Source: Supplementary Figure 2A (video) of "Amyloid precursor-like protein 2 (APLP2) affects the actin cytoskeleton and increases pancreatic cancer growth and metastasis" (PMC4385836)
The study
The authors ask what amyloid precursor-like protein 2 (APLP2) does in pancreatic cancer cells. They use the human line S2-013 (a SUIT-2 subclone) carrying a doxycycline-inducible shRNA against APLP2. Adding doxycycline (Dox, 1 µg/ml) lowers APLP2; cells without Dox are the control.

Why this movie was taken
It is one of a set comparing migration with and without Dox in a scratch assay. A confluent culture in a 6-well plate was scratched with a 200-µl pipet tip and filmed live at 37°C in 5% CO2 on an inverted microscope. The file has no caption and the frames no condition label, so whether this is the No Dox or the Dox culture is unsure. Single greyscale panel, apparently transmitted light, with no colour marker; the dark central area at the start is the scratch. The printed clock (apparently h:min:s) runs from 00:00:04 to 18:00:05. The methods state 30-min intervals over 24 h, but the file has about 112 distinct frames. Scale bar 10 µm.

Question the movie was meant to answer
How do the cells at the scratch edges behave over time, and how does the cell-free area compare between cultures with and without Dox?

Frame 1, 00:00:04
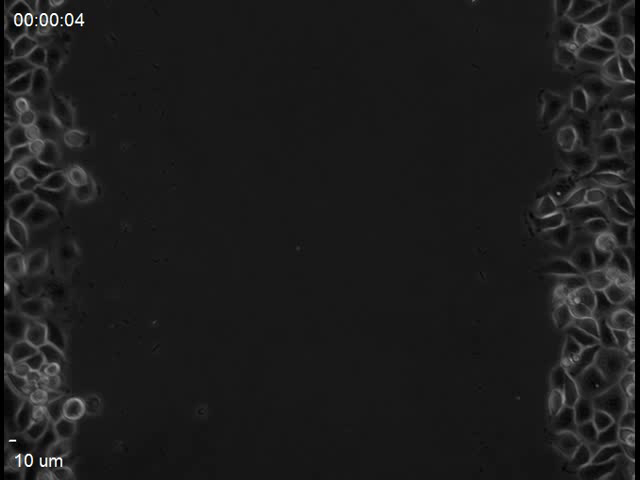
S2-013 pancreatic cancer cells form an epithelial sheet held together by cell-cell contacts, and the scratch has just removed a strip of it, leaving two facing margins that have lost neighbours on one side. In epithelial sheets generally, that loss of contact lets edge cells polarise toward the free space: Rac- and Arp2/3-driven actin pushes out lamellipodia, integrin adhesions grip the substrate, and myosin contraction brings the cell body forward, while junctions pull followers along. Proliferation can add to closure over 18 hours. APLP2 is a transmembrane relative of amyloid precursor protein, linked in other work to endocytic trafficking; the experiment asks whether lowering it changes this migration. Whether these cells received Dox is unknown, so this movie alone cannot show APLP2's effect.

At this moment the system is at its starting state. Polygonal cells remain packed behind both margins, and the gap is essentially cell-free, about 0.6–0.7 mm wide if the small scale bar is read correctly. The margins are ragged, and most edge cells show no obvious broad lamellipodium, though a few are tapered or thin-edged toward the gap. Bright, rounded cells on or near the sheet could be mitotic, loosely attached or injured by the tip; one frame cannot separate these.

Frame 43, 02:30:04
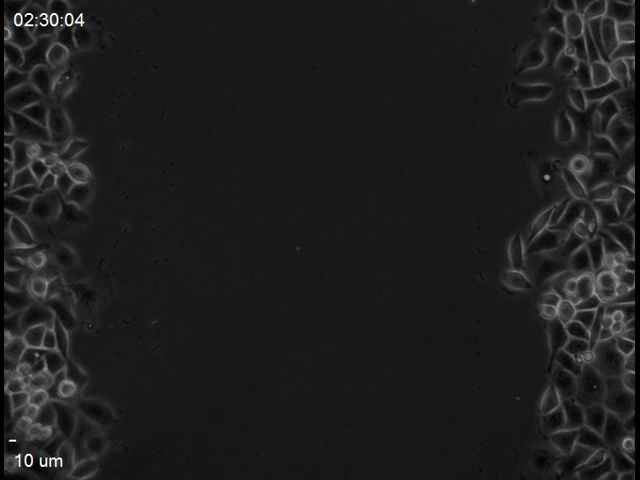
The edge cells have begun to polarise and crawl into the gap, but unevenly, so the margins become more ragged rather than advancing as straight fronts. On the right margin, a string of elongated cells swings out of the sheet, moving fastest in the first 30–50 minutes. It then gains little ground, with its lead cells turned partly along the margin. Its tip gains roughly 40 µm and stays the most advanced point of that edge. Above it, two edge cells start later, mostly after 01:00, but their fronts gain more, about 50 µm each. The lower of them stretches toward the gap with a broader front, probably a lamellipodium pulling a narrower body, and seems to be loosening from its neighbours. The left margin creeps less, except where flat, thinly spread cells reach out at its lower end.

The string's cells stay close together, suggesting that junctions couple them, though contact alone cannot prove pulling. Spreading and migration probably account for most of this early gain; the rounded cells within the sheet still cannot be assigned to division. The gap remains mostly open.

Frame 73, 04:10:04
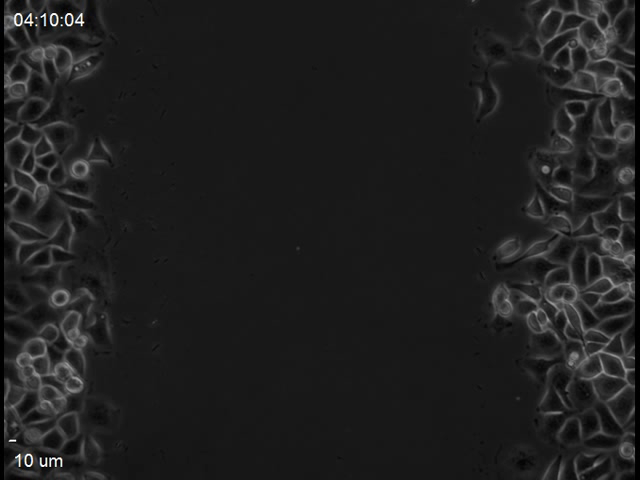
The sheet is now shedding a few leader-like cells while most of both margins creeps, so the advance depends partly on how firmly each cell stays attached. The stretched cell high on the right margin has pulled free: its rear retracts between about 03:00 and 03:30, and it moves roughly 50 µm into the gap before turning along the margin. That sequence fits front protrusion followed by myosin-driven release of rear adhesions. The neighbour above follows similarly, flat-fronted but still tethered to the sheet by a thin tail.

The earlier string has split. Its lead pair separates from the cells above, fans out, then bunches up beside cells behind, gaining only about 10 µm, while an elongated pair above extends further. Its junctions therefore look transient, which weakens the idea of sustained pulling.

Just behind that margin, a rounded cell gives way to two facing cells that flatten by 03:50, probably a division. The left margin advances mainly where individual cells reach out, and the gap stays mostly open.

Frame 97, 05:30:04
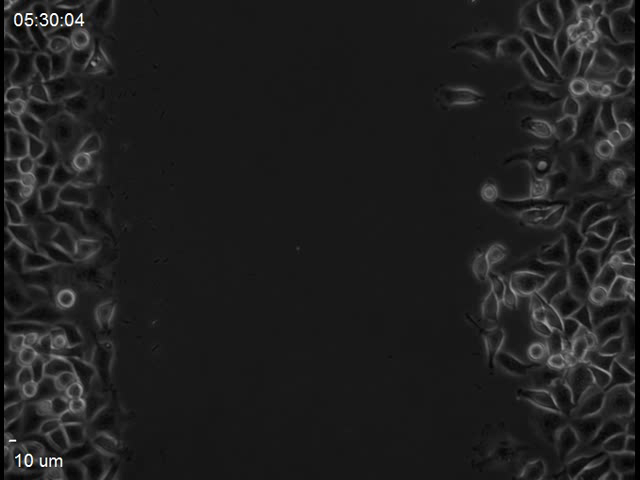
The right margin is now loosening into individually steered cells, so front protrusion and contact release are setting the advance more than sheet pushing. The freed cell high on that side hesitates along the margin until about 04:30. It then builds a new front, drags a tail and points into the gap by 05:30, its front some 50 µm further on. It probably moved its Rac-driven front while adhesions behind let go. Its neighbour above stretches forward but keeps touching followers.

Lower down, a smaller cell advances steadily, about 65 µm in 80 minutes, yet becomes round; it may be entering mitosis or simply gripping weakly. One former lead cell extends a long, thin process that fails to carry it forward, and then turns along the margin. Cells around it regroup, leaving bare space behind them, so contacts keep being exchanged without restoring a tight front.

The left margin remains more cohesive and gains only about 10–20 µm in most places.

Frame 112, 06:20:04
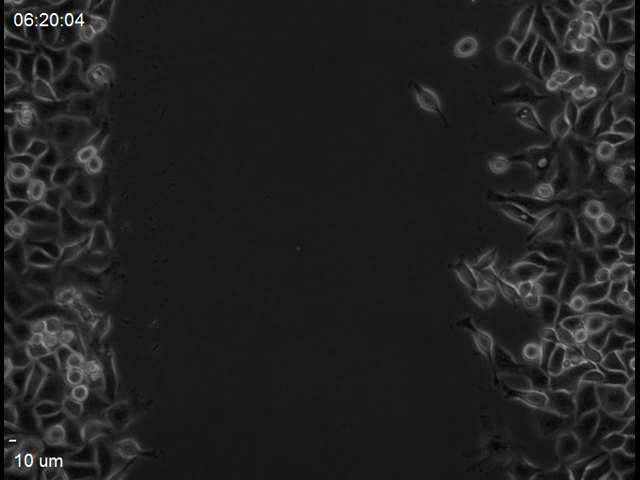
Single cells now lead the advance, but their polarity and grip are unstable. The freed cell high on the right margin collapses into a compact shape at 05:40, turns along the margin, then forms a new front and trailing tail; its body ends about 50 µm further into the gap. This fits Rac-driven protrusion being lost and rebuilt. The cell above loses its tether by 06:00, then rounds up by 06:20; it could be weakly attached or entering mitosis.

The small rounded cell lower down spreads slightly around 06:00 and rounds again without dividing, moving along the margin between its neighbours' extended fronts. That makes the earlier mitosis idea less likely than weak adhesion. Below it, the former string's cluster fans out and gains roughly 30 µm.

At the left margin, two cells leave unusually long round phases. One, round since about 03:10, gives way to a pair at 06:20; another, round for more than two and a half hours, breaks at 06:10 into an elongated, blebbing mass. Slow mitosis with a vigorous exit is likely, but death cannot be excluded. Behind the right margin a round cell also becomes paired, probably by division. The left margin otherwise stays cohesive, except at its lower end, where a cell sends a process about 50 µm into the gap.

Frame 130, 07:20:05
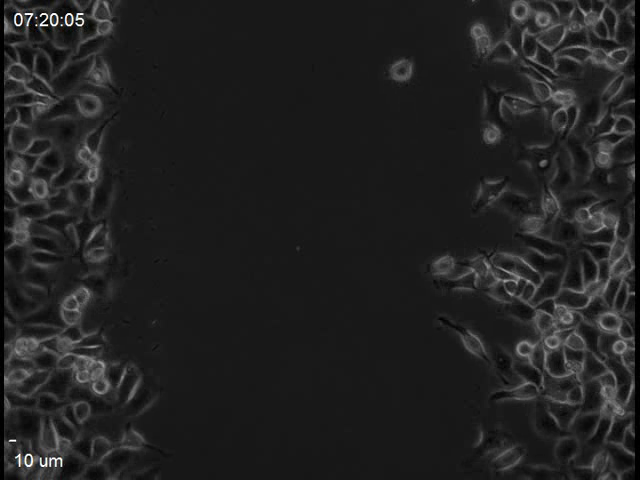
The lead cells keep cycling between polarised crawling and compact rounding, so ground is gained in bursts. The freed cell high on the right margin crawls obliquely on, then pulls in its front and tail and rounds up by 07:10, its body some 35 µm further into the gap. Mitotic entry or lost adhesion could both explain this.

The cell above it, round since 06:20, becomes two-lobed at 07:00 and stays paired, so mitosis now looks likelier than weak attachment. The small cell lower down instead re-spreads, elongates and rounds again undivided, drifting along the margin, which again favours unstable grip.

The former string's lead cell rounds at 06:30 and re-spreads by 06:50, probably too briefly for a full mitosis. Cells behind stay in contact, forming a tongue whose tip gains about 30 µm, so follower coupling has partly returned. The left margin advances mainly at its lower end, where flat cells fan out. Behind it, the blebbing mass condenses by 07:00 into small bodies, and the pair above becomes a group of three by 06:40. Late cell separation, one division into three or rounded neighbours could each explain these groups, which do not yet spread.

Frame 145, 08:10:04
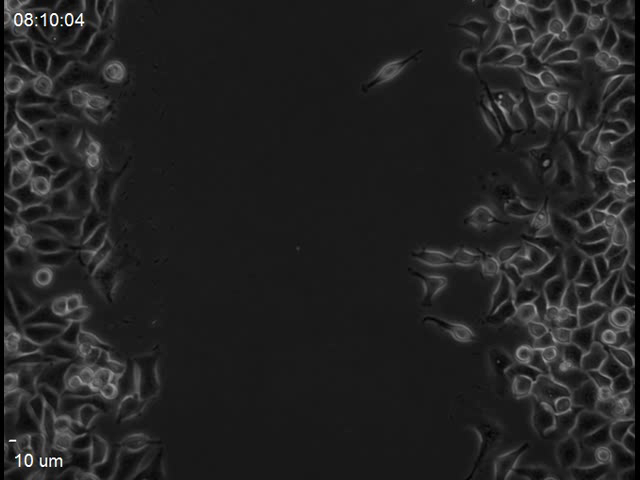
The sheet keeps feeding crawling cells into the gap, but they still travel by repolarising rather than as a firm front. The freed cell high on the right margin starts stretching within ten minutes and becomes a two-ended spindle. It has not divided, so its rounding was probably lost grip, not mitosis. Its body gains only about 15–20 µm because adhesion at both ends limits net travel.

The pair above it flattens into two separate cells, one reaching into the gap, which strengthens the division reading. A round cell at the left margin also becomes paired by about 07:50.

The tongue thins into a single file, its tip gaining roughly 25–30 µm, while a cell beneath peels away by 08:10. Follower coupling therefore remains local and breakable. Below, an elongated cell withdraws its long tail between 07:30 and 07:50, then its body moves forward about 20 µm, consistent with rear adhesion release, probably myosin-driven.

The left margin spreads flat cells along its middle and lower parts but gains little.

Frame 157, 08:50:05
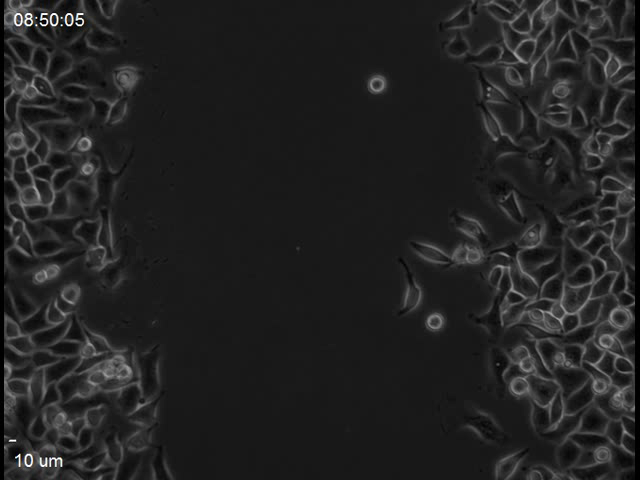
Detached cells are giving up their polarised shape while cells still touching the margin keep spreading. The freed cell high on the right stays a spindle until 08:20, then pulls in both ends by 08:30 and remains round, its body about 20 µm further into the gap. Lower down, the cell that had withdrawn its tail rounds by 08:20, loses its last front remnant by 08:30 and also stalls. Mitotic rounding, which remodels adhesions and stiffens the actomyosin cortex, could explain both; so could lost grip. Neither has divided.

The cell that peeled away beneath the tongue stretches along the margin and gains roughly 15–20 µm. The tongue's tip hardly advances while its followers bunch up, so crowding behind is not visibly pushing it forward. Flat processes from the sheet edge spread into the bay behind.

At the left margin, a rounded edge cell flattens toward the gap, and a round cell behind becomes a pair, probably by division.

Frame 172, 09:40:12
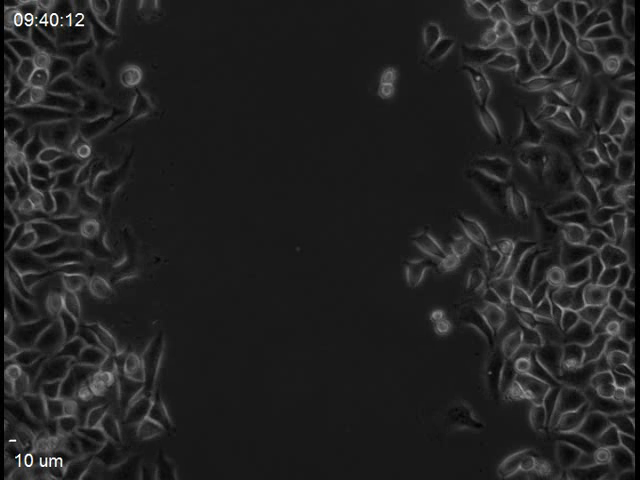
Division now explains why the two detached cells on the right stalled. The freed cell high in the gap, round since about 08:30, becomes a pair by 09:10, and the lower one stays round until 09:30, then pairs by 09:40. Both probably rounded as they entered mitosis, when cells in general remodel adhesions and stiffen the cortex, so the lost-grip alternative weakens. Dividing pauses their crawling but leaves two cells in the gap; neither pair has spread yet, so the extra cells have not gained ground.

The paired cell behind the left margin flattens into the sheet by 09:10, as daughters re-adhering would.

Near the top of the right margin, two neighbouring cells separate from the sheet together and move about 30 µm into the gap. The tongue's tip gains nothing; the cell that had peeled away shortens and returns beside it, so contact is reversible. Broad, flat cells fill the bay above. At the left margin, one upper edge cell rounds, while lower cells extend roughly 15 µm.

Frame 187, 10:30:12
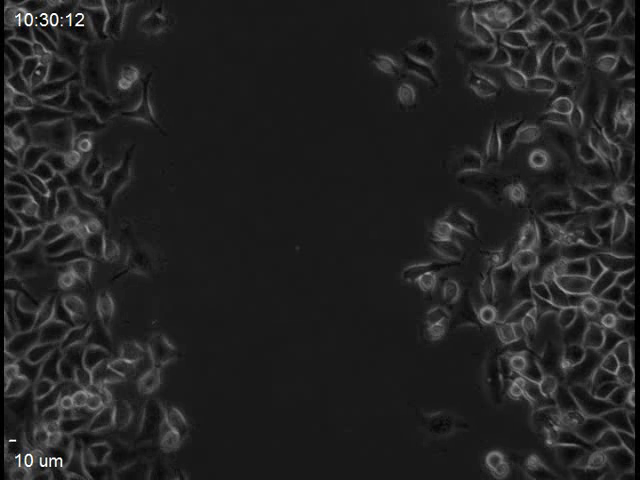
Both detached cells on the right have finished dividing, and their daughters are gripping the substrate again, which supports the mitotic explanation for their stall. The upper pair begins to elongate and part by 10:00. By 10:30 one daughter is a spindle and the other still an oval, close to the two cells that had left the sheet together. The lower pair flattens later, by about 10:20, and stays in contact. Neither pair has yet gained much ground.

Division also pauses cells at the margins. The rounded upper-left edge cell becomes a pair by 10:10–10:30, while a broad, flat cell in the right-hand bay rounds up by 10:00, probably entering mitosis.

The tongue loses its visible link to the sheet around 10:00–10:10 and becomes an island, its tip only about 10 µm further on, so sustained pulling of followers looks unlikely. A very thin cell lower down crawls roughly 30 µm without rounding, showing that steady adhesion can pay off. The lower left margin gains about 20 µm.

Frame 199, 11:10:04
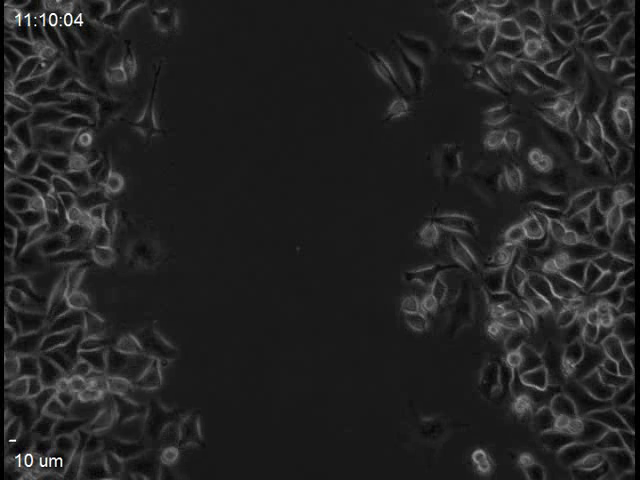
The sheet is dividing and re-spreading at once, and this interval shows newborn cells regaining motility. The daughters of the lower detached cell, still side by side, travel roughly 30 µm into the gap, so that mitotic pause now yields ground. High on the right, the spindle-shaped daughter draws out a long process that reaches about 30 µm further, but its body hardly follows, suggesting protrusion without release of the rear.

The cell that rounded in the right-hand bay becomes a pair by 10:40, confirming mitosis; the daughters stay round, so re-adhesion lags. At the left margin, an elongated edge cell pulls in and rounds by 10:50, probably entering mitosis, while the earlier upper-left pair spreads.

The tongue's isolation was temporary: by about 10:50 one of its cells stretches back to the margin as a bridge. Contact is re-formed, yet the tip gains nothing, so coupling may restrain cells as well as guide them. The lower left edge spreads some 20–30 µm forward, still in contact with followers.

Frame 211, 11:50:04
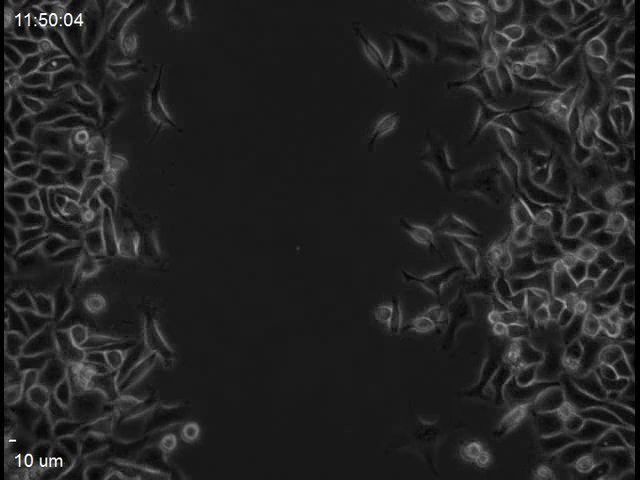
Newborn cells are regaining grip, while others give up their spread shape, so division keeps turning advance on and off. In the right-hand bay, the round daughters flatten by about 11:30–11:40. A nearby pair also elongates, and its cells line up with neighbours along the margin, partly closing the bay.

At the front of the lower cluster, two adjoining cells, probably the detached cell's daughters, move another 30–40 µm into the gap, mostly after 11:20. High on the right, the spindle's body now catches up with its long process, suggesting delayed rear release, while the cell below breaks contact and crawls away obliquely. The tongue's rounded tip cell becomes a spindle and parts from its neighbours, gaining only 15–20 µm.

On the left, the edge cell that had been round since 10:50 loses its single round outline at 11:50 and gives way to what look like two bodies, so its rounding was probably mitotic. Mid-margin cells spread out to meet a flat cell ahead of them. The foremost lower cell instead retracts and rounds by 11:40, as does an edge cell above; both may be entering mitosis, but neither has divided.

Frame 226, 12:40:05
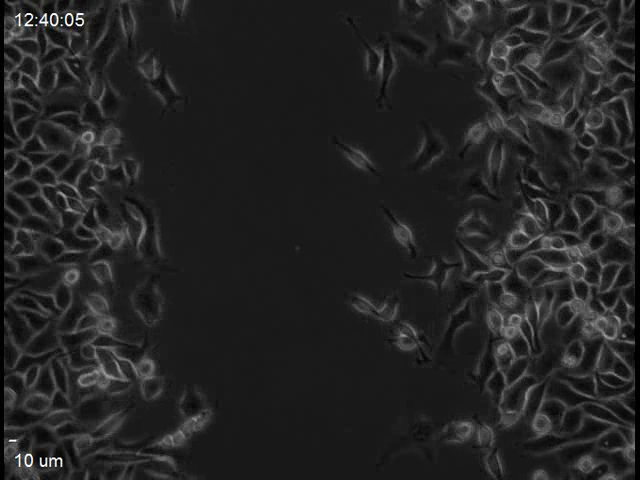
The sheet is still supplying the gap through both division and single-cell crawling, and brief rounding proves not to mean mitosis. The rounded cells at the lower left change in turn: the rear one becomes lobed by about 12:00, while the foremost stays a clean ring until 12:10. By 12:20 both have given way to a row of small bodies, probably two sets of daughters. This supports the mitotic reading, though the daughters have barely re-spread.

High on the right, the cell that had crawled away rounds by 12:10 but elongates again from 12:20 without dividing. Its body ends about 40–45 µm further into the gap, so it probably shed and rebuilt adhesions while moving.

The lower cluster's lead cell extends a new front and gains roughly 40 µm; the tongue's former tip cell gains about 25 µm alone. Cells behind it stay tied to the margin.

At the upper left, an elongated detached cell shortens by 12:00, and what is probably a neighbour from the edge joins it by 12:10, so contacts can re-form ahead of the margin.

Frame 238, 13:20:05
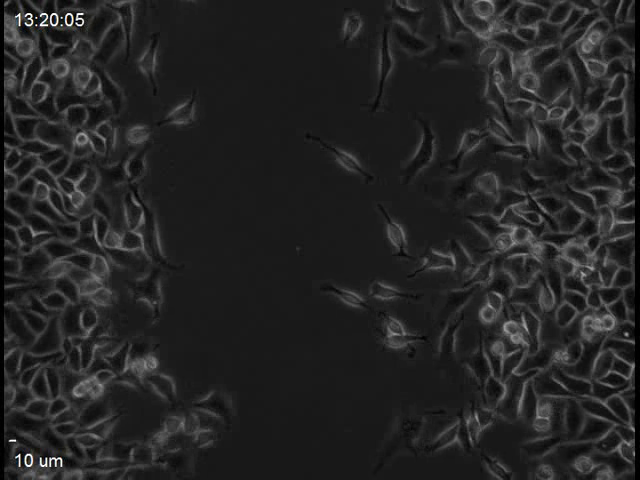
Cells ahead of the margins are dissolving their contacts, and the cells so freed gain ground mainly by extending polarised fronts. In the lower right cluster, the two leading neighbours draw apart into aligned spindles by 13:00, and the front one's tip gains roughly 40 µm. High on the right, the spindle's process advances about 35 µm but its body only about 15 µm, so protrusion again outruns rear release.

The upper-left contact was short-lived, breaking by 12:50. Its leading cell rounds then, but re-elongates by 13:00 and ends about 25 µm further into the gap undivided, which fits brief loss and rebuilding of adhesions. Near the top right, one of two side-by-side cells slides off its partner and rounds by 13:10; mitotic entry or weak grip could explain this.

The lower-left row of small bodies loosens and flattens by 13:10–13:20, as re-adhering daughters would, while a flat cell ahead spreads some 30 µm. Behind the upper right margin, a spindle cell also rounds, possibly entering mitosis.

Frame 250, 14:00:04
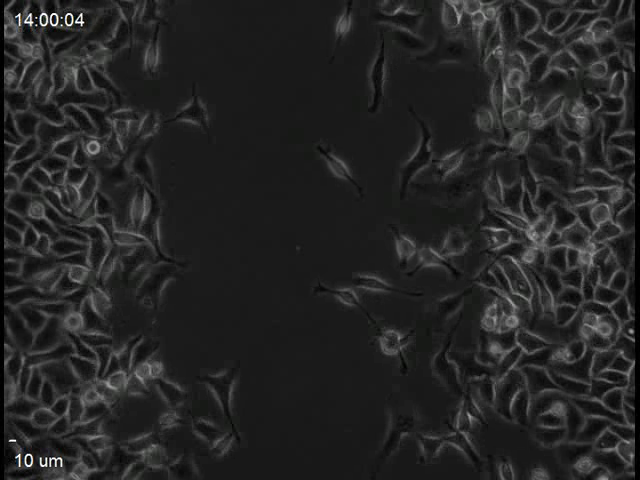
Contact between cells re-forms ahead of the right margin, while most of the foremost cells gain little because their fronts and grip are unstable. The lead spindle high on the right pulls its front process back about 15–20 µm as its body moves a similar distance forward, so the earlier protrusion ends partly in catch-up. The spindle below it rounds by 13:30 and slips about 20 µm back toward its followers, undivided, suggesting lost front adhesion.

Near the top, the cell that had rounded is elongated again by 13:30 without visibly dividing, so weak grip now looks likelier than mitosis. A margin cell crawls out to touch the crescent-shaped cell ahead by about 13:40, and the lower cluster's second spindle slides forward to overlap its leader. A cell behind them rounds by 14:00, keeping thin tethers, possibly entering mitosis.

At the lower left, the foremost flat cell narrows into a long body along the margin, trading spreading for polarity without real gain. The gap stays mostly open.

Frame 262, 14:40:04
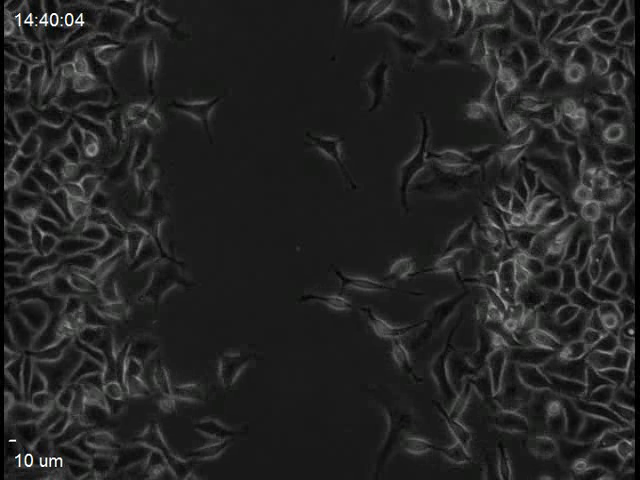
The foremost cells again advance by remaking their grip. At the lower left, the long flat cell withdraws its trailing process between about 14:20 and 14:30, then broadens a new front some 30 µm further into the gap, fitting rear release followed by protrusion. The detached upper-left cell briefly contracts to a spiky body around 14:20, then re-extends with little gain.

On the right, the previously rounded spindle balls up again by 14:20, slips about 25 µm along the margin, and re-elongates by 14:40 undivided, so unstable adhesion still looks likelier than mitosis. The lead cell high on that side instead widens its front and gains 15–20 µm, while the lower cluster's two spindles extend their tips 20–30 µm.

The tethered round cell behind them gives way to two elongated cells by 14:40; division or separation of overlapping cells could explain this. Follower contact persists above: the cell touching the crescent-shaped one stretches into a bridge toward the margin, yet the crescent barely moves.

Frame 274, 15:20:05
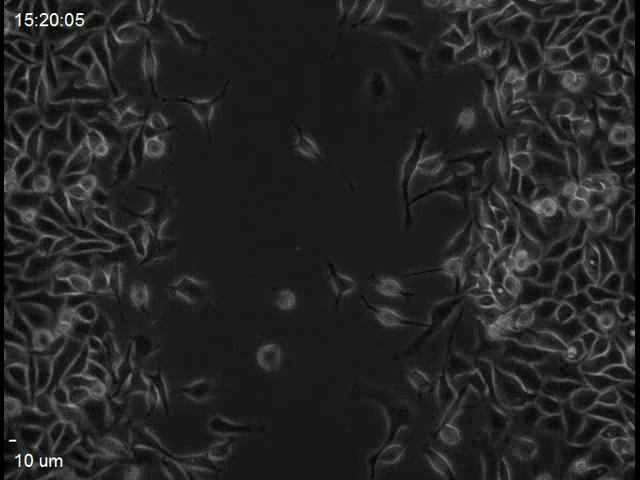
Both leading scouts now combine a fast advance with loss of their spread shape. In the lower right cluster, the front spindle breaks from its partner and draws its body about 60 µm into the gap, reaching and slightly passing its earlier front tip. It is compact by 14:50 and nearly round by 15:10, so rear release probably outran new adhesion. At the lower left, the long cell first points into the gap, then rounds at 15:10–15:20 after moving some 50 µm. Either could be entering mitosis; neither has divided. These cells from opposite sides now lie within about 100 µm of each other, though the gap is mostly open.

The left middle margin releases a flat edge cell by about 15:00, and a cell behind it rounds. High on the right, the lead cell's body slides forward about 30 µm, leaving a long tail still anchored. The crescent-shaped cell stays put as its bridging neighbour shortens and another reaches its lower end, so contact changes without advance.

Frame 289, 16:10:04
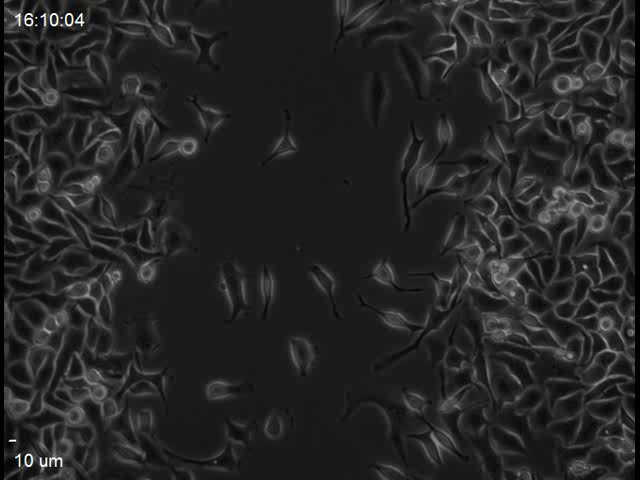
The two rounded scouts prove to have been regripping rather than dividing: both start to re-elongate by 15:30 and stay single, which weakens the mitotic reading. The one from the right slims into a spindle some 25 µm further into the gap, while the one from the left crosses about 45 µm toward the right side. The flat cell released by the left middle margin also travels roughly 60 µm, then turns along the margin beside that right-hand spindle. Cells from opposite sides now lie only tens of micrometres apart, but the gap above stays open.

High on the right, the lead cell loses its anchored tail by 15:30, leaving a small piece behind as its body gains about 25 µm; adhesion there probably outlasted the tail itself.

A lower-left cell gains about 55 µm but rounds by 16:00. Inside the right sheet, one rounded cell becomes paired, probably by division, while another turns lobed by 15:40, perhaps blebbing during division or dying.

